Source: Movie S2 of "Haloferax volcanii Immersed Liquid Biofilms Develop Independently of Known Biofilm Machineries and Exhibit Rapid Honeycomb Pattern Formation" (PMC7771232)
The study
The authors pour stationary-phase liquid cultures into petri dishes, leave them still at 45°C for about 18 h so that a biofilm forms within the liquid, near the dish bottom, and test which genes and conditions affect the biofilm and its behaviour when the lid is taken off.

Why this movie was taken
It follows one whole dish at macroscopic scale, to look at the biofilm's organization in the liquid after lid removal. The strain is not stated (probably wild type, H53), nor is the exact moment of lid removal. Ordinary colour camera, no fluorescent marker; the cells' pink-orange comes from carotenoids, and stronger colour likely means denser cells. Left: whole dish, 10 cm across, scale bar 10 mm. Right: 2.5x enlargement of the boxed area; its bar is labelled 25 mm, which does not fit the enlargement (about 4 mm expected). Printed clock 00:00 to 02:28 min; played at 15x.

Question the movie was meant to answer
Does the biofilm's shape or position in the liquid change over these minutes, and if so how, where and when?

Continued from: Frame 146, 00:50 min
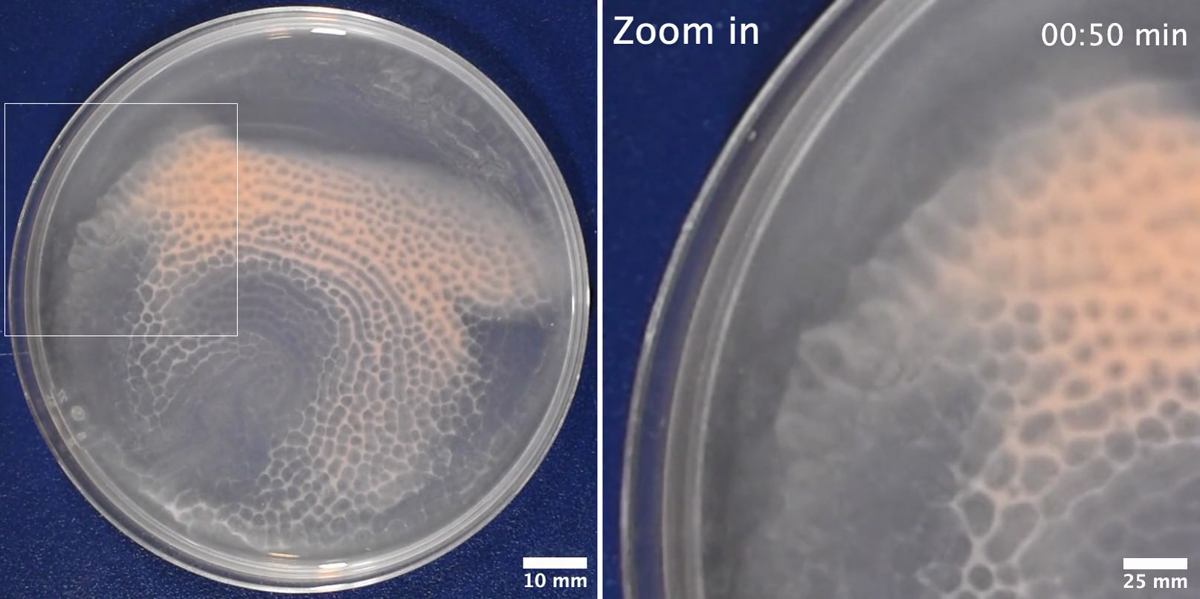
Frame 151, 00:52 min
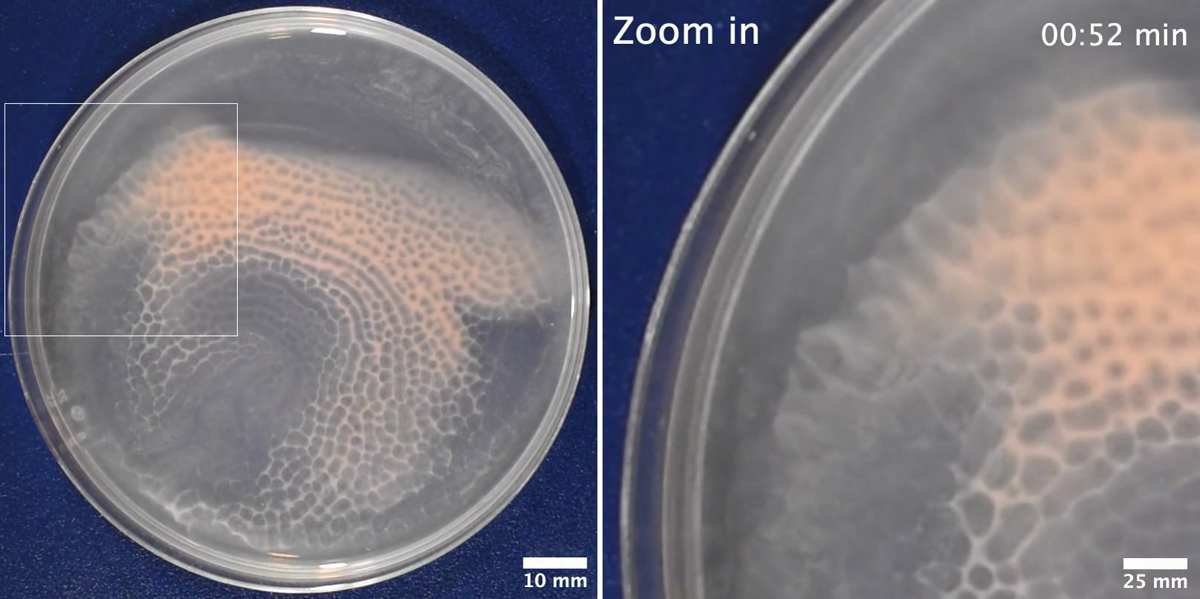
The honeycomb keeps its plan over these two seconds, but its gaps are filling slowly in the dense bank. Compartments in the bank, the sheet and around the sparse centre keep their neighbours and places. Contrast between gaps and walls in the bank nevertheless slips by a few per cent, continuing a steady decline while the sheet and the walls beside the sparse centre hold theirs. The ridges on the bank's outer edge and the haze on the thin flank change too little here to read.

With no walls visibly breaking or compartments merging, the pattern is changing more slowly than when the gaps opened. Either steady flow is still holding cells in the walls, or the cells stick together well enough to stay there after being gathered; this interval cannot separate the two. The spacing of 1–3 mm is similar to the few-millimetre liquid depth probable in such a dish, as expected if convection cells set it, but the depth is not given.

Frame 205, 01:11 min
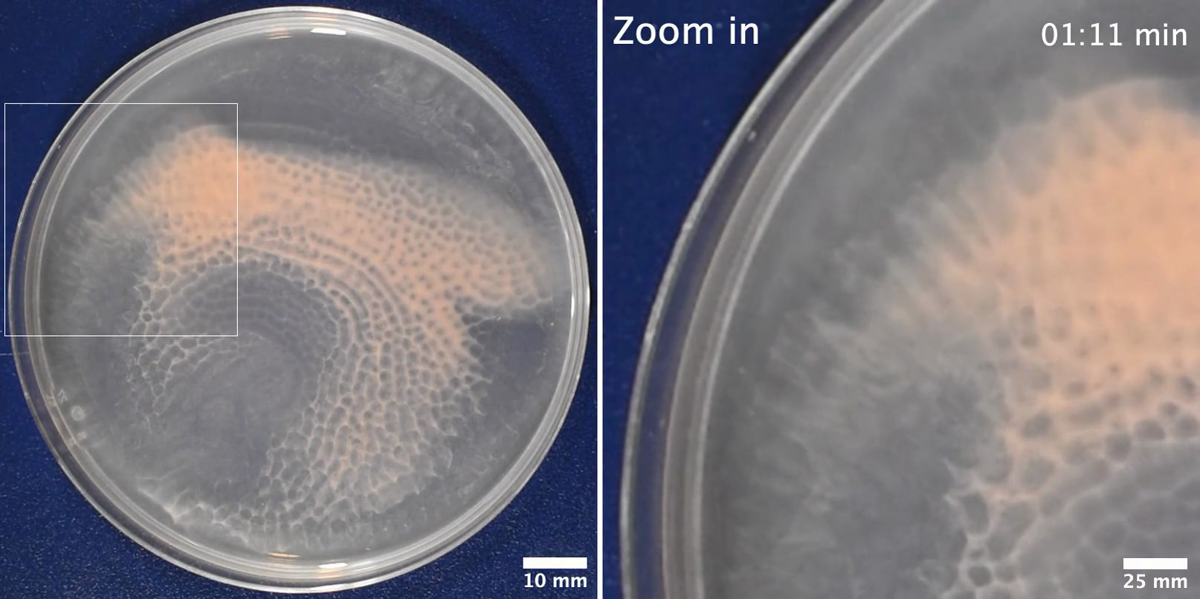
The honeycomb is now clearly dispersing, starting in the boxed region while most of the sheet keeps its compartments. On the thin flank, the closed pockets along the outer edge gradually open and fray into fine strands pointing toward the rim. At the bank's outer edge an arched wall bulges rimward by about 01:00 and comes free of the layer by about 01:06, the first cells to leave it. In the dense bank, cells progressively fill or veil the gaps, halving their contrast, until much of it looks almost even, and compartments bordering the sparse centre become smaller and less regular. Walls on the sheet's opposite side also turn ragged. This steady trend outlasts the swings in sharpness, so it is real loss of the pattern.

Erasing millimetre-wide gaps within 19 seconds requires roughly 0.03–0.05 mm per second, still well beyond swimming. Probably the convection that gathered cells into walls now lifts them in rising liquid and spreads them over the gaps, with the strands as sheared walls. Sideways collapse of the walls remains possible, because height cannot be seen from above. The persisting sheet suggests that flow or cooling differs across the dish.

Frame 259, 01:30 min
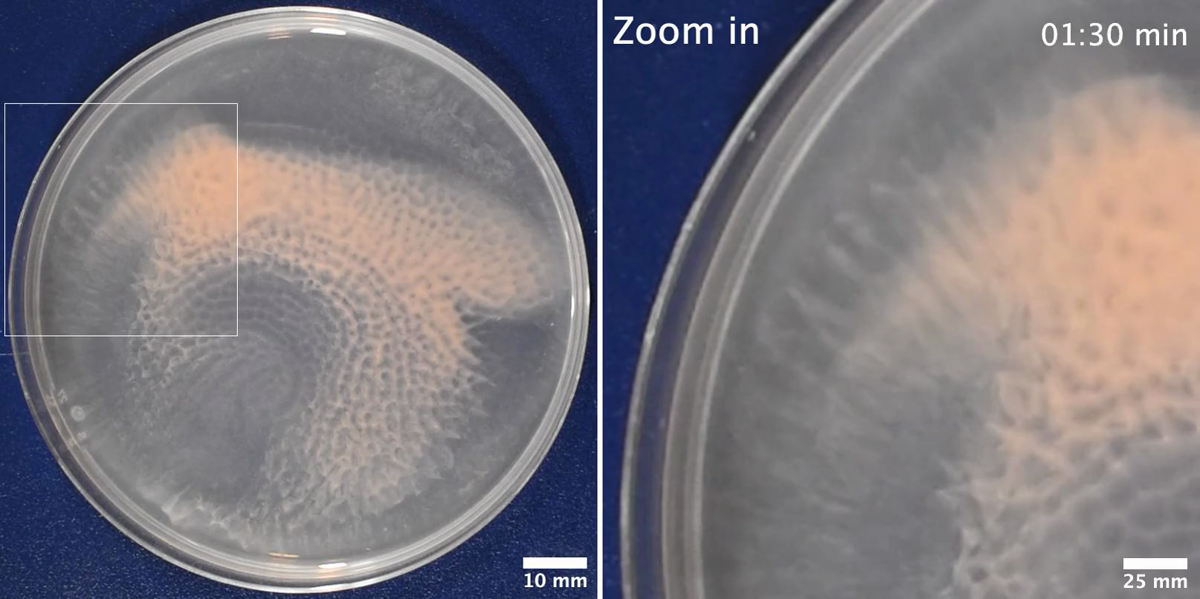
The honeycomb's breakdown has now spread from the boxed region into most of the sheet. Compartments there shrink as their walls broaden and smear into short, slanted ridges. Along the old arcs, the long rows of gaps break into small irregular ones, and the closed polygons beside the sparse centre turn into ragged strands. Because this progresses steadily, cells are probably leaving the walls and spreading over the gaps, as rising liquid would cause. The later loss in the sheet fits its later patterning, so each region seems to pass through the same sequence with a delay.

At the bank's outer edge, more wisps join the first detached loop by about 01:14–01:20, and the row travels about 2 mm toward the rim at roughly 0.1 mm per second. Over the same time the edge of the layer left behind retreats inward by about a millimetre, so the cell-poor band opens from both sides. Flow carrying torn walls explains this, and opposite movements so close together suggest outward flow at one depth and return flow at another, though depth cannot be seen.

Small, faint gaps appear in the dense bank from about 01:24, possibly new sinking plumes, but they are too weak to call a second honeycomb.

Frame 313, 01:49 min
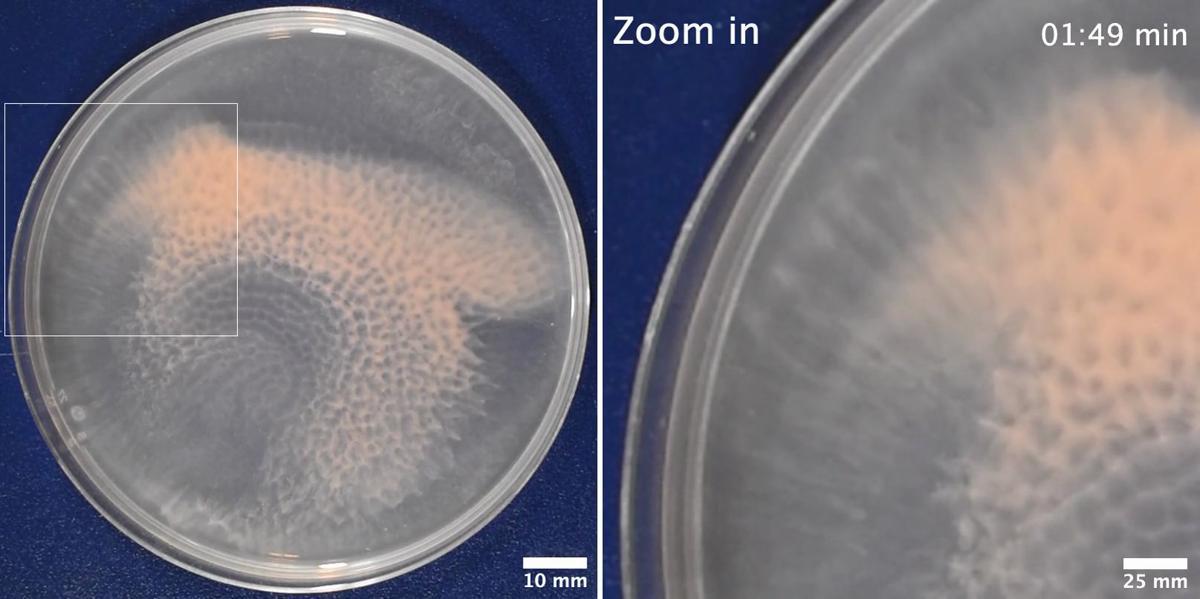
The biofilm is now re-forming compartments where the first honeycomb had broken down. In the inner sheet and along the old arcs, the long concentric rows of gaps are replaced by rounder gaps with new walls running across them, and contrast, which had been falling, levels off and begins to recover. Little of the first arrangement remains recognizable along the arcs, so cells have been displaced anew rather than held in old walls. Cell cohesion alone could not open new gaps; continuing small convection cells, perhaps with renewed sinking plumes, are the likeliest cause. The few gaps in the dense bank deepen until about 01:40 but remain shallow, separate and no more numerous.

The detached wisps travel another 1.5–2 mm toward the rim at close to 0.1 mm per second, lengthening as they go, while the edge of the bank behind them retreats slightly. Fine strands fringe that edge, pointing the same way, so outward flow is probably shearing loosely joined cells from it. Depth cannot be seen, but cooling against the wall could drive such a circulation.

The sheet's far tip does not recover; its walls continue to fade.

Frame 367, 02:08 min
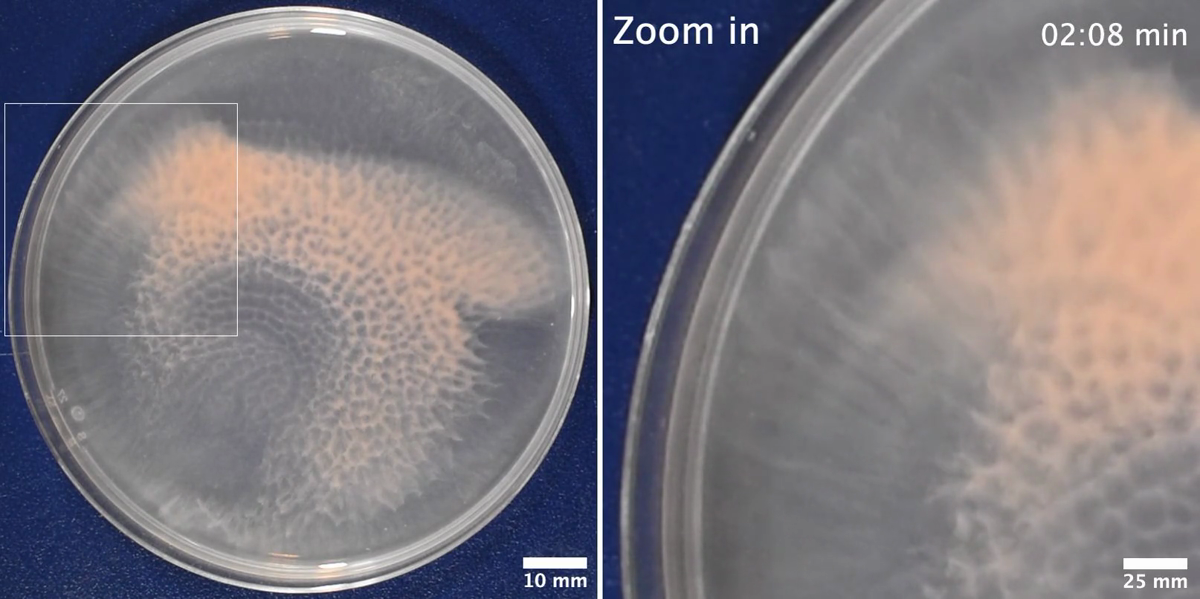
The biofilm is sorting into two zones: cells nearer the sparse centre are being packed around open, rounded gaps, while those toward the rim are smeared into streaks. In the inner sheet and along the old arcs the new compartments sharpen and become a second network, laid out differently from the first. In the sparse centre, thin cross-walls divide the concentric rows into small cells. In the dense bank, the shallow outer gaps weaken into soft radial streaks while those nearer the centre stay distinct, so its renewed porosity does not become bank-wide.

The detached wisps keep advancing, by 1 mm or more, and their tips come within about a millimetre of the wall, while their bodies draw out into long radial streaks. Frayed walls also point toward the nearest rim on the sheet's far side. Outward flow across the outer part of the dish, superimposed on local convection cells farther in, would explain both; swimming would not. The growing haze near the rim suggests shed cells being diluted into the liquid, although vertical movement would look similar.

The sheet's far tip continues to fade, so recovery is regional.

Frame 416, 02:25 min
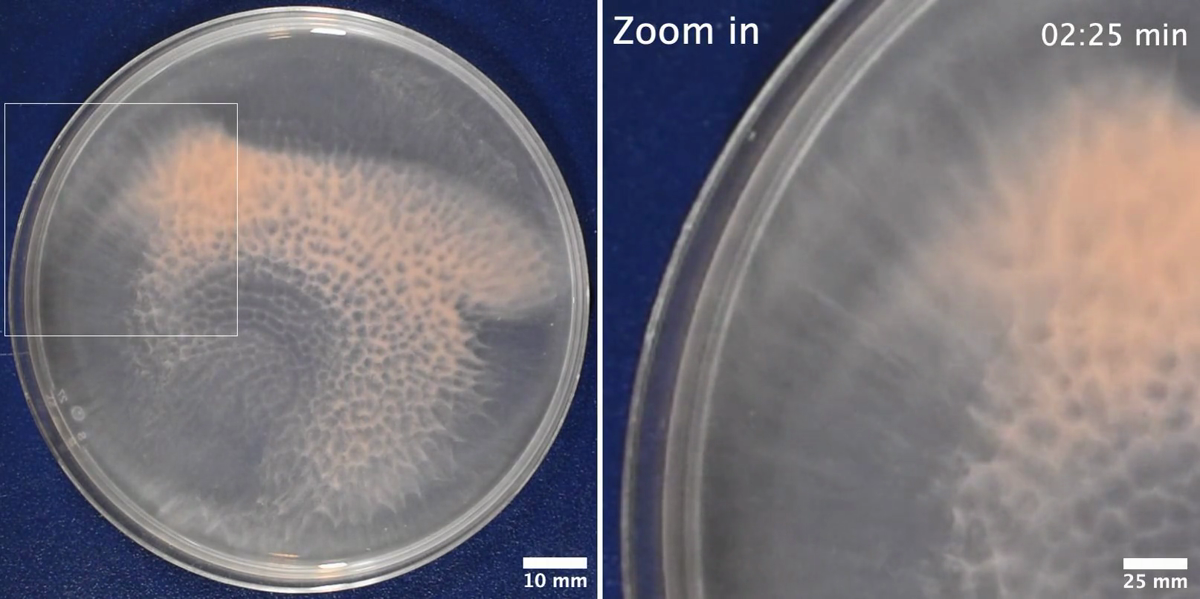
The biofilm keeps sorting into the same two zones, but more slowly: cells toward the rim are still drawn into streaks, while those nearer the sparse centre stay packed around rounded gaps. Most compartments of the second network in the inner sheet and along the old arcs keep their neighbours, and contrast there still rises a little, so cells continue to be gathered into its walls. The gaps do not spread across the outer bank, where long, soft radial streaks persist, and the frayed strands on both sides still point toward the nearest rim. The wisps that reached the wall blur into streaked haze between the bank and the rim. Outward flow near the rim with small convection cells farther in would explain this, although the flow itself remains unseen.

Almost two minutes after the first gaps opened, the layer is neither smooth nor in its first pattern: that honeycomb has largely been replaced. Walls rebuilt in new places favour continuing flow over a pattern simply preserved by cell cohesion, though cohesion may still help the walls hold.

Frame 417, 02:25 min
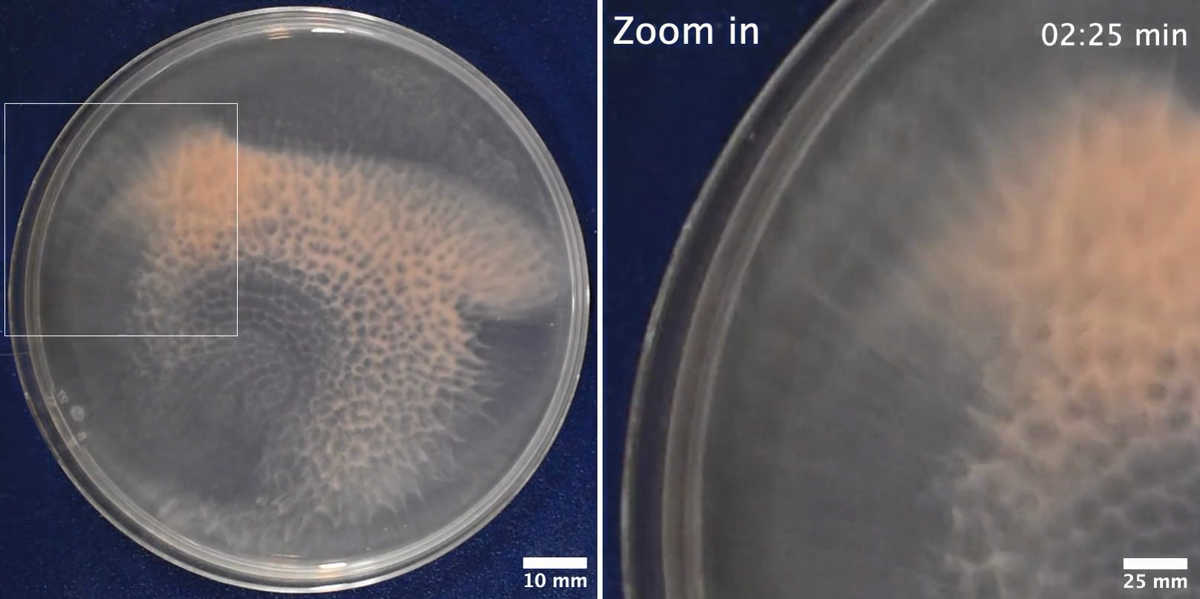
The biofilm did not visibly reorganize within this interval of less than a second. Cells near the sparse centre stay packed around the same rounded gaps, the sheet's compartments keep their neighbours, and the frayed walls still point toward the nearest rim. This is expected even if the liquid is still flowing: at the roughly 0.1 mm per second seen earlier, cells would move less than a tenth of a millimetre.

The bank and the streaked haze near the rim look duller, but the bare rim and the background darken with them, so this is a camera or encoding shift and not loss of cells or carotenoid. Because tone can swing this much in under a second, colour and brightness alone cannot show late thinning of the layer. The two zones rest on shape, not colour, so that reading stands.

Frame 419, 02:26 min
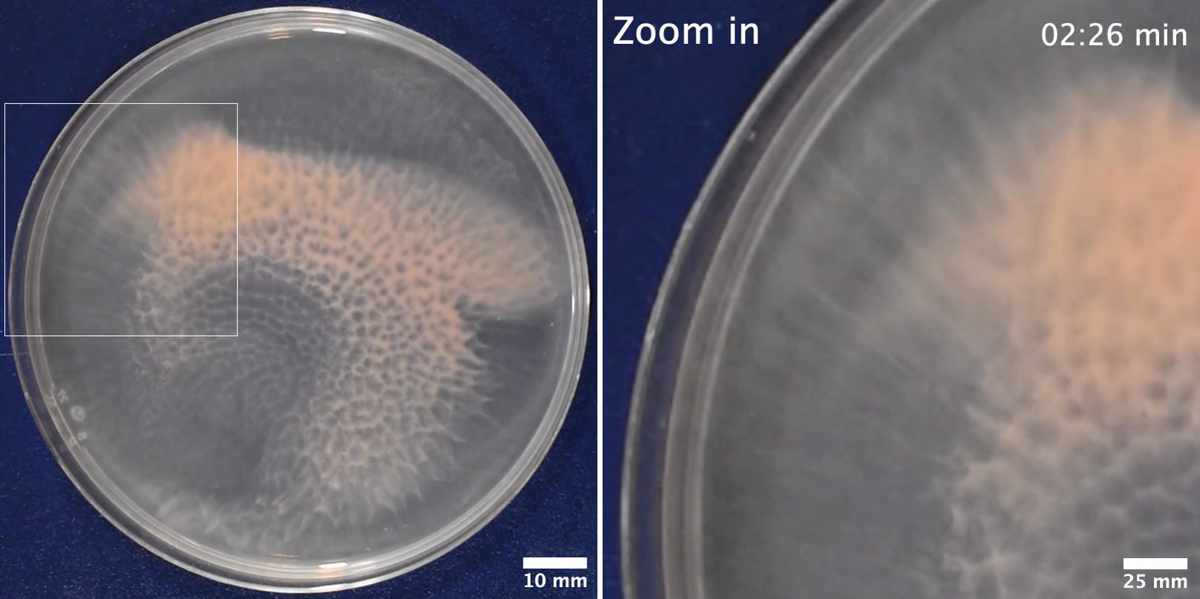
The biofilm did not visibly reorganize over this roughly one second. Cells around the sparse centre and in the sheet stay packed in the same walls, and the pointed strands on the sheet's far side keep their positions and lengths. The bank regains its warmer tone together with the background, which supports reading the preceding dullness as an image shift, not lost cells or pigment.

Fine radial streaks in the dilute haze between the bank and the rim look crisper. They were already faintly present, so this is probably sharpness, but they suggest that shed cells there lie in lines rather than being evenly mixed. In other liquids, convection under a sideways flow often changes from closed cells into rolls aligned with that flow. A similar change could explain rounded gaps inward and streaks outward here, with cells carried passively, although stretching of old walls alone would look much the same.

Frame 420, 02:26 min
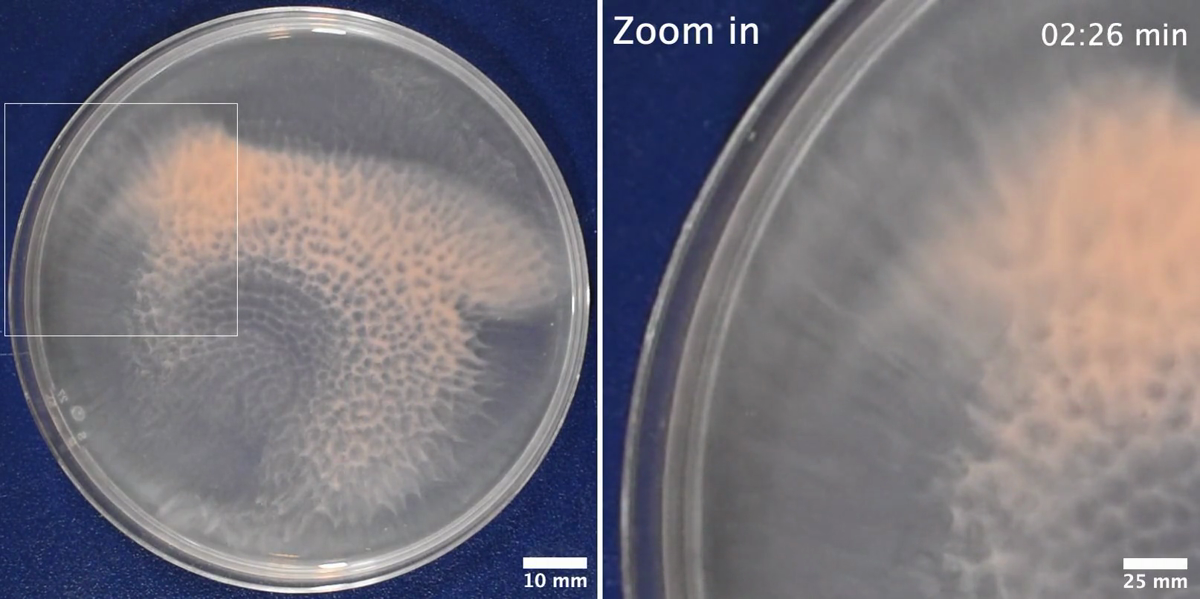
The biofilm did not visibly reorganize in this interval of less than a second. Cells stay packed around the same rounded gaps beside the sparse centre, the sheet's compartments keep their neighbours, and the frayed walls on its far side still point toward the nearest rim. At the roughly 0.1 mm per second estimated earlier, passively carried cells would move less than a tenth of a millimetre, so this stillness does not show that the flow has stopped.

In the dilute haze between the bank and the rim, the faint radial streaks lie in the same places, with only small differences in softness that match the video's usual swings. Their persistence makes it a little more likely that shed cells really lie in lines there, but it cannot separate convection rolls from stretched remnants of old walls.

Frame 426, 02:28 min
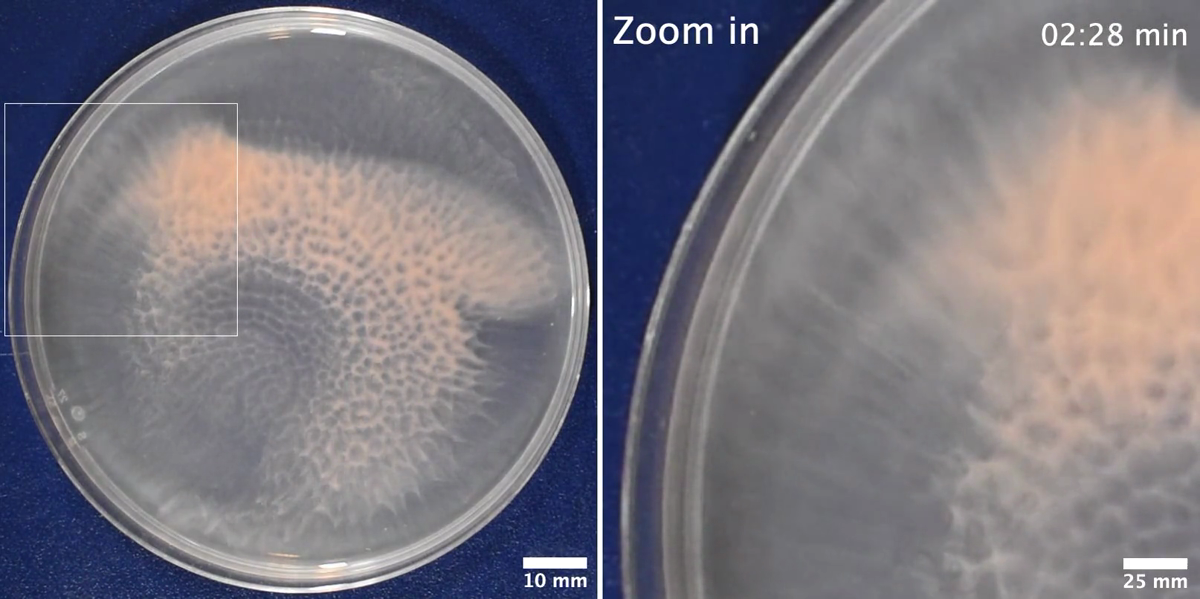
The biofilm did not visibly reorganize over these last two seconds. Cells stay packed around the same rounded gaps near the sparse centre, the sheet keeps its compartments, and the streaks in the haze near the rim only soften and sharpen within the video's usual swings.

The movie therefore ends with the community rearranged but not settled. For its first 20 seconds the layer only crept and lost fine texture; its cells were then gathered into honeycomb walls between about 00:24 and 00:39. That pattern partly dispersed, first and most strongly toward the rim beside the bank, and from about 01:35 a second network with a different layout formed in the inner sheet and along the arcs. The dense bank and sheet barely shifted sideways as a whole, while torn walls travelled to the rim, at speeds that require moving liquid rather than swimming. Evaporation-driven convection remains the likeliest cause, but the movie shows neither the flow, nor the cells' depth, nor a dish kept covered, so the link to lid removal is inferred. How much cell cohesion helps the walls persist also stays open.

